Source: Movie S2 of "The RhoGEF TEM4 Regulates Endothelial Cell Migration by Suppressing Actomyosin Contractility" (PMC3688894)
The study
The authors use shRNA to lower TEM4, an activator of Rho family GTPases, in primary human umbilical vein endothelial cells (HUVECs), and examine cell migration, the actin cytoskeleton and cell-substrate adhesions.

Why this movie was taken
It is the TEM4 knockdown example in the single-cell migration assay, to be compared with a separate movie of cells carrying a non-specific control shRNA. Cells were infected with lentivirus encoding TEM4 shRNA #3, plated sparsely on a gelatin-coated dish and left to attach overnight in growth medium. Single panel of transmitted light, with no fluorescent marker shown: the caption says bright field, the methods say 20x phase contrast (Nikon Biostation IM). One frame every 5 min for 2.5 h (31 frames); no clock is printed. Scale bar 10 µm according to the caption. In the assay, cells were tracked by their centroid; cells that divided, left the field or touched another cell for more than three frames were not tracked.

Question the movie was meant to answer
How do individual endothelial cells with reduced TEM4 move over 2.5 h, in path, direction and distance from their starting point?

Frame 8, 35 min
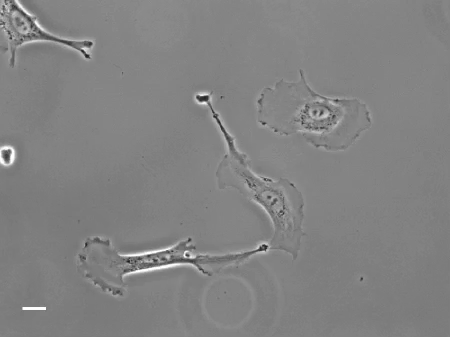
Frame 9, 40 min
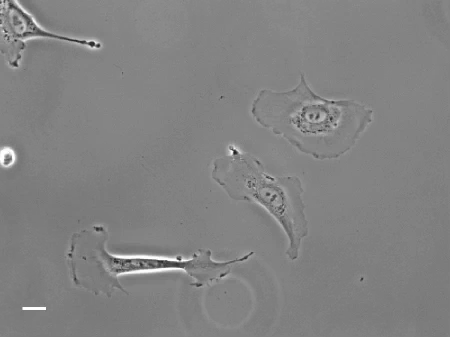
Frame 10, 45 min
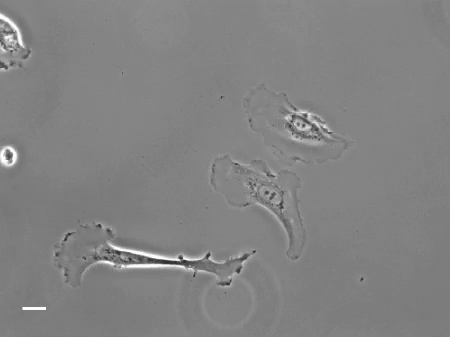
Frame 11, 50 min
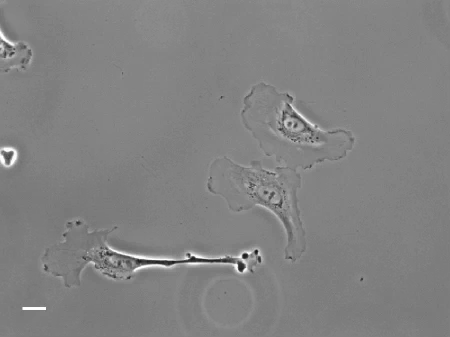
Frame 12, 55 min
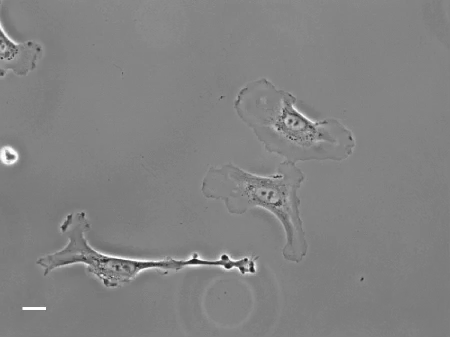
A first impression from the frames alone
A phase-dark terminal knob often appears one frame before an arm releases. Seen: several arms pass from broad fan to thin stalk to dark knob, then recoil. A knob or beaded end is followed by loss or strong recoil within 5 min in the bipolar stalk (35 to 40 min), the fourth cell (40 to 45 and 70 to 75), the multipolar upper arm (85 to 90), the bipolar left arm (105 to 110) and the multipolar upper stalk (120 to 125). Stalks that still have a fan can refill, as the bipolar stalk does around 20 min. There are exceptions: the multipolar tether carries knobs from 50 min but fully recoils only by 70, and one knobbed arm (120-130 min) is replaced by spreading lamella. Inference: the knob may mark collapse of the distal sheet onto a few last adhesions, a near-commitment point for release. It could instead be the first, unresolved part of the recoil.

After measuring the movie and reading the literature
Dark tips often, not always, precede arm recoil
In one movie of three crawling blood-vessel cells, arms that were about to be pulled in often first showed a dark knob at the tip, but three of nine knobs held on, some appeared only after the arm had started to shorten, and untreated control cells show knobs too.

Endothelial cells crawling alone extend several arms and then pull most back. The question is whether a dark knob at the end of an arm announces release.

First, what is missing. Scoring was not blind. Nothing in these movies marks adhesions or myosin on the arms, and five-minute frames cannot resolve the recoil. The comparison that could be run, knobbed against unknobbed tips of similar length, showed no significant excess in this movie (5/12 v 17/61, p=0.49), with a detector contaminated by lamellae and scale-bar hits.

The knobs are real: compact bodies 73-95 grey levels darker than a steady background at the six named events. I measured nine onsets on three cells, six chosen by the first reader and three added because they held. Six of nine were released by the next frame. In six of nine the tip had not moved in when the knob appeared; four of those released and two held. In the other three the arm had already shortened by 9, 22 and 15 px, so recoil was possibly or certainly under way. Both of the reader's alternatives therefore occur. Because the set is selected, these counts are not rates.

The knob is not a commitment point. In the main movie three of nine held. In the ROCK-inhibited TEM4 movie one arm stayed knobbed at f5-10, moving only 2-9 px per frame. In the RhoC movie a knob stayed on the dish while the stalk thinned away. Arms also recoil without a knob.

The sequence is not exclusive to TEM4 loss. The control shows fan, knob at the same place, then loss at f1-3. Another control arm, at f19-20, had already moved in by about 19 px before the knob frame. Automated tips in the control favour an association (7/14 v 11/69, p=0.010), but the ROCK-inhibited TEM4 movie (5/24 v 22/95, p=1.0) and the RhoC movie (1/4 v 2/18, p=0.47) do not, and frames of one arm are not independent.

The simplest account is ordinary retraction of an anchored arm, whose end gathers into a thick body before or during release. Last adhesions, tension and any role of ROCK in knob lifetime are untested. The parts of the paper read, with Figures 2 and 8 opened, do not describe knobs. The nearest paper opened shows HUVECs drawing out thin connections that break when the rear stays attached. What is left is a small staging detail of a known event, worth testing only with fast imaging of many arms.

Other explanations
1. The knob is an early, unresolved part of recoil, about 22% as the main account. For: 3 of 9 main-movie onsets had already moved in by 9-22 px. In S1 f19-20 the tip had moved in about 19 px before the knob frame, and in S9 the f11-13 knobs sit on an arm already shortening (by eye). Against: 6 of 9 onsets with no inward movement, and knobs that hold.
2. A specific commitment state that triggers release, about 8%. For: S1 automated tips 7/14 v 11/69, p=0.010; length-matched 6/11 v 9/47, p=0.025, though frames from one arm are not independent and both sets contain false hits. Against: main movie p=0.19 to 0.71; S8 5/24 v 22/95, p=1.0; S3 1/4 v 2/18, p=0.47; S9 one knob, not lost; 3 of 9 held.
3. Phase-contrast effect of a rounded or lifted end, about 5% as the whole account. It probably adds to the darkness and halo; it does not explain the change from fan to compact body.
4. An effect of TEM4 loss: not supported, since control S1 shows it. A difference in rate was not tested.

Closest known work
Nearest paper opened: PMC4063953 (passages read). HUVECs with impaired rear release elongate until the thin connection between body and attached rear breaks and leaves a fragment. Same: anchored rear, thinning stalk, break. Differs: bacterial effector setting, large motile fragments, no knob staging.
PMC7842913 (passages read): RhoA/ROCK activation and stable focal adhesions impede rear detachment; Y-27632 reduces fragmentation. Different trigger; no knob staging.
Abstract only, not opened: PMC6414652 (adhesion failure and sudden matrix recoil), PMC11473597 (migrasomes on retraction fibres), PMC5641356 (neurite retraction and growth-cone collapse by RhoA/ROCK).
What is left as new: only the order fan, knob at a still-held tip, then release or holding, in sparse HUVECs, from 9 onsets. I found no paper staging it, in seven title/abstract searches.

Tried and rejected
Corrections made on rechecking: S1 f18-21 is not a clean example, because the tip had moved in about 19 px before the knob frame. The second S8 knob (f23-26) held only at f23-24 (4.5, 5.0 px) and then moved 24.5 and 25.3 px, so it is not a long-lived knob. The f17 right-arm knob holds but formed after 22 px of shortening. Tether values from two base points are now kept apart.
The first automated detector missed known knobs, so its null was discarded. The second finds five of the six named sites, one only in the frame before. Pooled main+control (13/27 v 29/137, p=0.007; length-matched 11/23 v 26/108, p=0.039) is not relied on because frames are not independent and pooling hides the main-movie null. Whole-frame registration was driven by cells; debris was used instead. S3 and S9 have 16 frames against captions of 2.5 h and 3 h at 5 min, so intervals there are uncertain. Reach along an axis was not measured in S1, S3, S8 or S9.

